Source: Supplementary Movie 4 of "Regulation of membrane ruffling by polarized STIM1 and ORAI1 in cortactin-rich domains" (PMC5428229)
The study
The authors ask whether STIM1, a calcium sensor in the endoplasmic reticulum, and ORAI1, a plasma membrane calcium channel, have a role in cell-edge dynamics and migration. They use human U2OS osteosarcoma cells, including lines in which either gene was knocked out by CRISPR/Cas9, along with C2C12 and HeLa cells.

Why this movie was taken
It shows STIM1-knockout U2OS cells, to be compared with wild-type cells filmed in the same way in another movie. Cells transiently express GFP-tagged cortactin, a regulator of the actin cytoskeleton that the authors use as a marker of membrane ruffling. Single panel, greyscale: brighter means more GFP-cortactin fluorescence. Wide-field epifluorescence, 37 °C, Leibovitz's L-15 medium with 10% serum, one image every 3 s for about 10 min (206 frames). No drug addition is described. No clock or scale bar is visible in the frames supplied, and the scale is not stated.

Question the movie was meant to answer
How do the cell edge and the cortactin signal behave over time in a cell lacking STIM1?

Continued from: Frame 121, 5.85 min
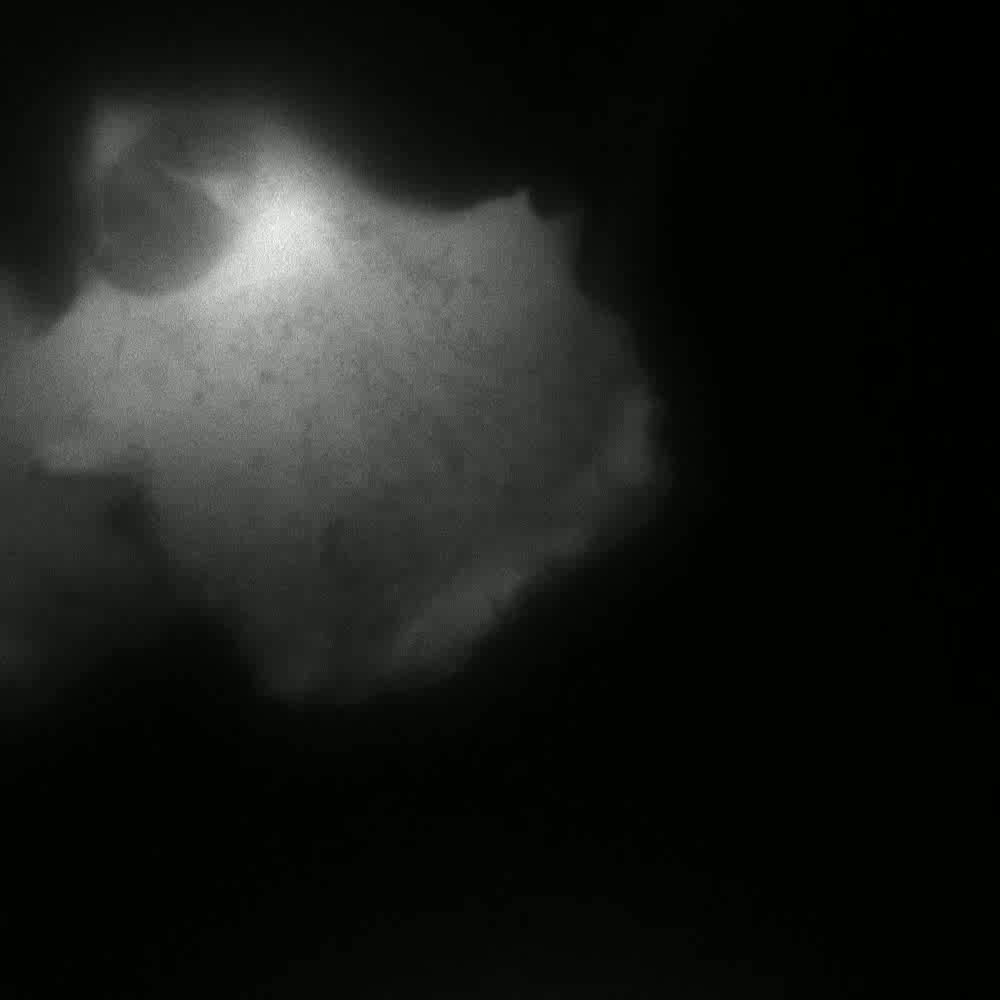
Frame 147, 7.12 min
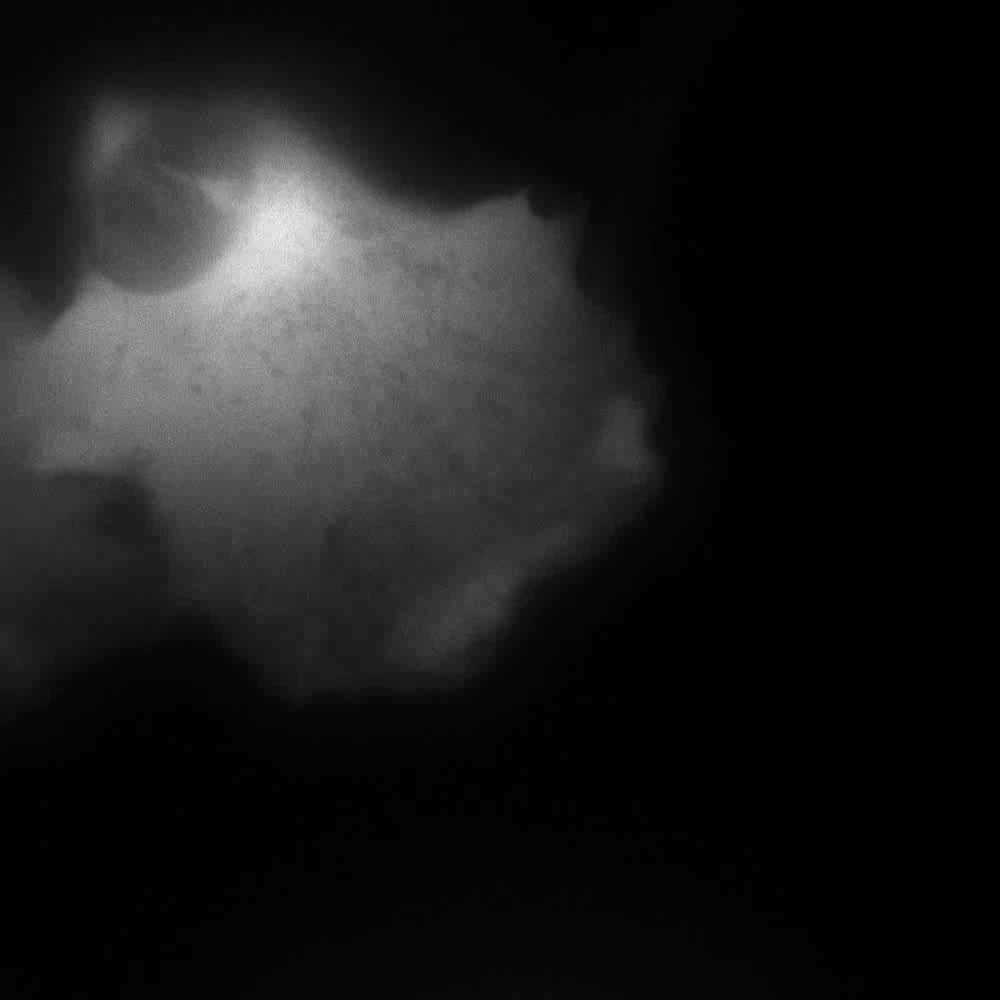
The knockout cell gathers its cortactin zone on the far lamellar margin back into a compact patch. The soft band left after the last focus broke up shortens into a wedge by about 6.5 min and persists, with a dim, thin flap outside it. The wedge also creeps inward from the edge, as expected if retrograde actin flow or a folding sheet carries it rearward. The same short stretch has now alternated between spread and compact states, which fits a lamellipodium repeatedly folding and settling, though renewed cortactin binding to branched actin could contribute. Neither state spreads along the edge.

The oblique band loses its sharp border and broadens, while the margin outside its lower end pushes out slightly, so the earlier pulling-in there was reversible. The bottom lobe's corner toward the neighbour draws in, leaving a more pointed tip and again offsetting the gain.

Near the nucleus, dark organelles keep shifting, probably through ordinary intracellular transport, but the cortactin pool stays put. The short process over the neighbour shows no clear further extension.

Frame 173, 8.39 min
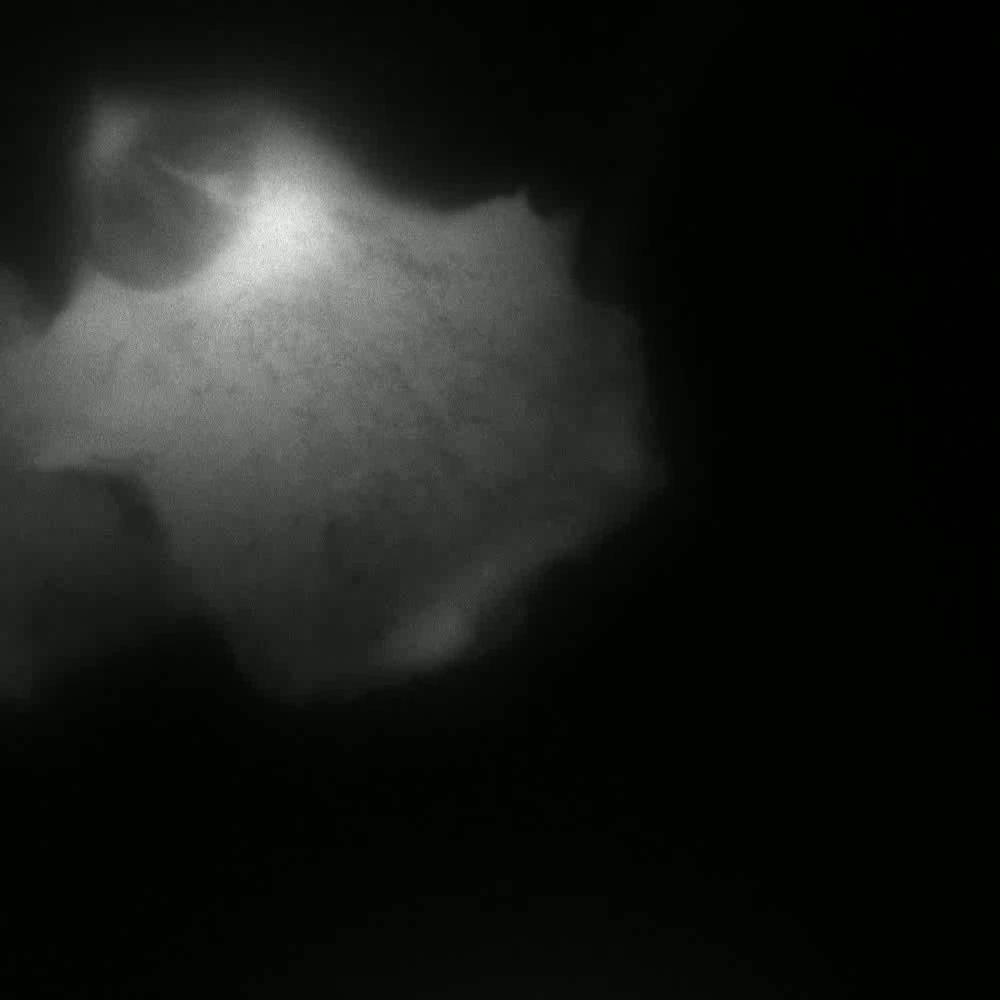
The knockout cell shifts its most obvious cortactin activity from the far lamellar margin to the lower end of the oblique band. On the far margin, the compact wedge keeps creeping inward and dims progressively, fastest between about 7.6 and 8.2 min, until only a faint trace is left behind a dim, smooth edge. The shoulder on its nuclear side fills out as it fades, which fits a fold settling flat, though branched actin could be disassembling and releasing cortactin.

The oblique band meanwhile narrows and concentrates into a focus at its lower end by about 7.6 min, as the margin outside draws in. That pairing again suggests a lamellipodium folding back or contracting locally. By 8.39 min the focus has softened and a thin, dim flap lies outside the band, probably a weak new protrusion. The bottom lobe's margin also becomes smoother and more oblique.

These local changes still neither join into a continuous rim nor visibly alter the perinuclear cortactin pool.

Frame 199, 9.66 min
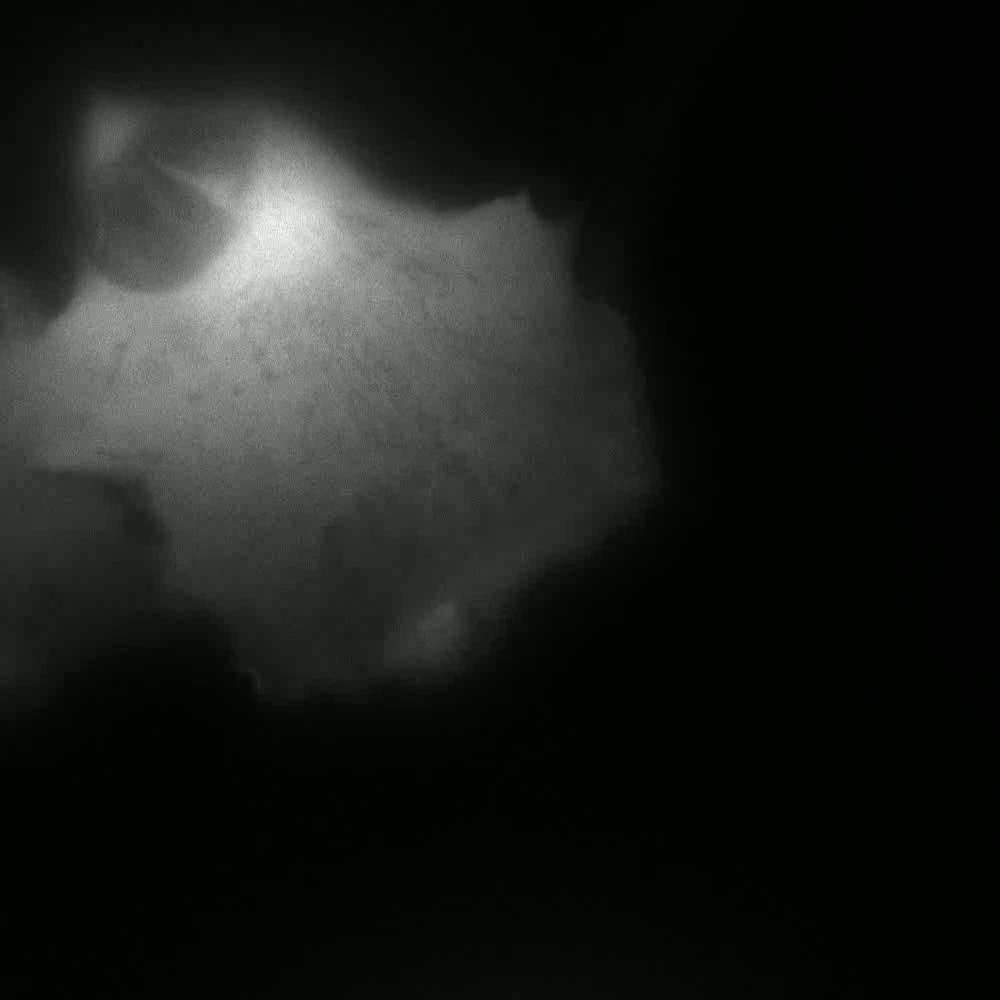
The knockout cell keeps its remaining cortactin activity at the lower end of the oblique band. The focus there persists and shrinks to a small wedge, while the upper stretch of the band, still visible at about 9.2 min, fades into the surrounding lamella. Actin may be disassembling along the band, or a fold may be flattening everywhere but at that end. The weak flap outside it turns ragged without becoming a sustained front.

The bottom lobe fills out slightly, and from about 9.5 min its corner toward the neighbour carries a tiny, sharp bright tip, probably a small upturned fold or a short spike. The far lamellar margin, where the earlier foci cycled, forms no new one. Dark organelles stand out more clearly, probably partly from focus, and the perinuclear cortactin pool stays put.

Over the whole movie, this cell ruffles without STIM1, but in short-lived, isolated patches with little net advance. Whether that is a deficit depends on the wild-type movie and more cells.

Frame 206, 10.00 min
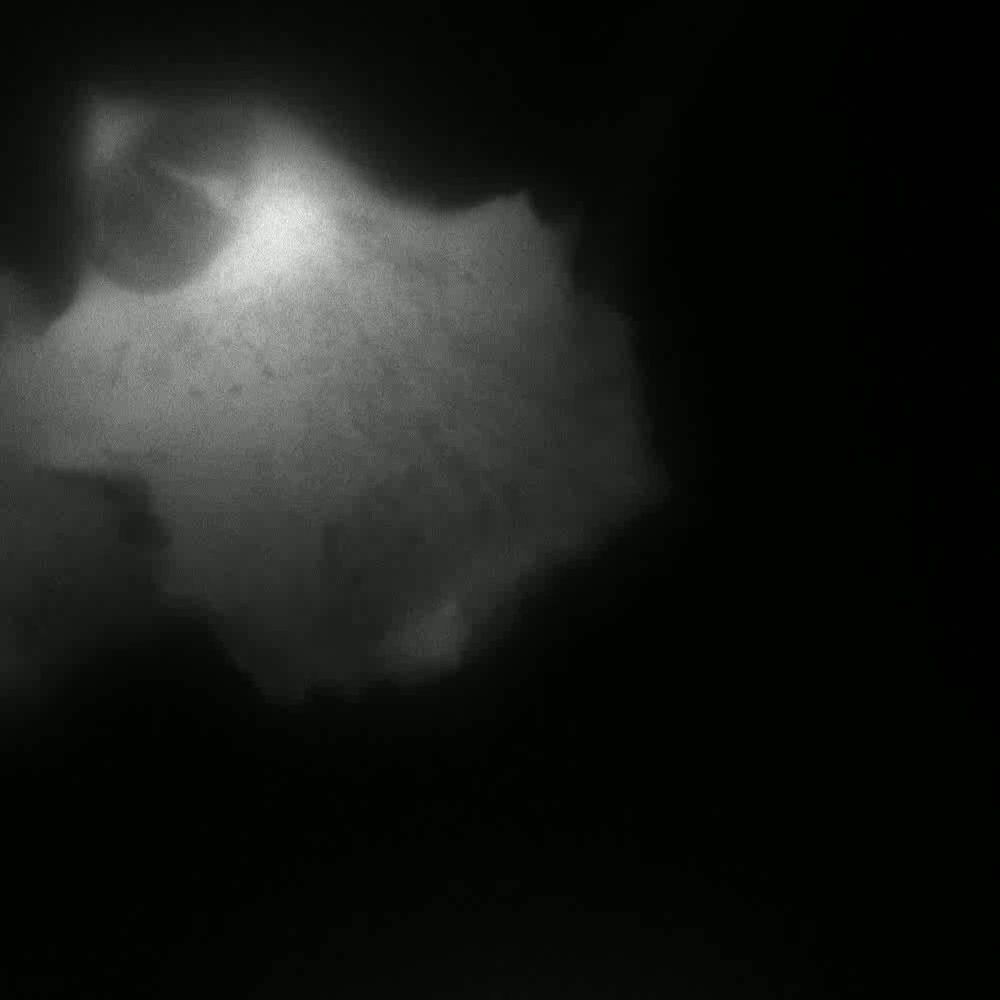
The knockout cell keeps its last cortactin patch at the lower end of the oblique band, but the patch changes shape. The small wedge broadens into a blunter, sharper-sided patch that now reaches the cell margin, while the ragged flap outside it draws in. Thin lamella folding back or contracting into the patch would explain both changes, although new cortactin binding to branched actin could add signal.

The tiny bright tip on the bottom lobe disappears by about 9.9 min and leaves a smoother margin. Such a brief life fits a small upturned fold or spike that settled or was withdrawn. On the far lamellar margin, the angular corner extends slightly to a finer point as the edge on its nuclear side flattens and draws in, so gain and loss again nearly cancel, with no new cortactin focus.

The perinuclear pool is unchanged. The recording ends as it ran, with local edge remodelling continuing without STIM1 but no continuous cortactin rim.

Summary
Cortactin binds and stabilises Arp2/3-branched actin (PMC11102864), so it normally gathers where a lamellipodium pushes or folds into a ruffle. In this STIM1-knockout cell, most GFP-cortactin stays in the cytoplasm, brightest beside the nucleus, where the cell is probably thickest. That perinuclear signal rises by about 11% over the first 3 min while the nuclear border facing the lamella recedes by about a tenth of the compartment's width, probably from thickening or a focus shift. The edge remodels only in small patches. On the far lamellar margin, a fold appears by about 0.4 min and breaks into foci by 1.4–1.9 min; the remaining patch disperses by about 3.0 min as a thin flap spreads forward. A new patch forms behind the flap and tightens into a compact focus by about 4.2 min while the flap draws back, and the flap returns by 4.68 min. The focus opens into a ring (5.1 min), spreads into a band (5.66 min), regathers (6.5–7.1 min), creeps inward and fades to a trace by about 8.2 min. Activity then centres on the lower end of the oblique band, which carries a blunt patch at 10.00 min. The bottom lobe trades small gains for losses, and the cell ends with nearly its starting outline. Weakly anchored lamellipodia folding and settling would explain this, though cortactin binding and release could contribute.

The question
Partly answered. Without STIM1, this cell still forms cortactin-rich, ruffle-like patches and can protrude locally, so STIM1 is not strictly required for either. The patches are short-lived or confined to short stretches and bring little net advance. The frames at 1.90, 4.68, 7.12 and 10.00 min show the isolated patches; comparing 0.00 with 10.00 min shows the modest change in outline. In the paper's wild-type movie, the filmed cell ruffles far more vividly: sharp, bright folds along several edges occupy about 5% of the marginal zone by one measure, against about 0.6% here and about 2% in the STIM1-rescue movie. The wild-type folds do not form a continuous rim either, so lacking one is not itself a defect. These are one movie each, with different cell shapes and possibly different focus, so they agree with a ruffling deficit but do not prove it. This movie does not measure calcium, and wide-field signal cannot separate cortactin recruitment from extra thickness.

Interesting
First, on the middle of the far margin, brightening tends to coincide with edge retreat (clearest at 3.8–4.4 min) and fading with advance; the link is weaker at the angular corner and absent at the shoulder. Cortactin patches here may mark failed, folding protrusions more than productive ones. Confidence is moderate; filming cortactin with a cytoplasmic volume marker and TIRF or interference reflection would separate recruitment, folding and adhesion.

Second, the far margin alternates between compact and spread states, then falls quiet as the lower end of the oblique band becomes the main site (about 7.0–8.2 min). Sites might compete for a limited supply of Rac activity or Arp2/3, or the timing could be coincidence. Confidence is low; longer movies with a Rac biosensor, and local photoactivation of Rac at one site, would test it.

Third, the concave margin between the nucleus and the pointed corner moves smoothly outward by about 7% of the nuclear compartment's width, mainly at 4.7–6.0 min, and holds its gain without a visible cortactin patch, while the ruffling middle of the far margin ends slightly withdrawn. Steady displacement and patchy ruffling may thus be separate behaviours, the first perhaps a relaxing contractile arc between adhesions. Confidence is moderate for the movement, low for the cause; paxillin and myosin II imaging, plus laser cutting of the arc, would test it.

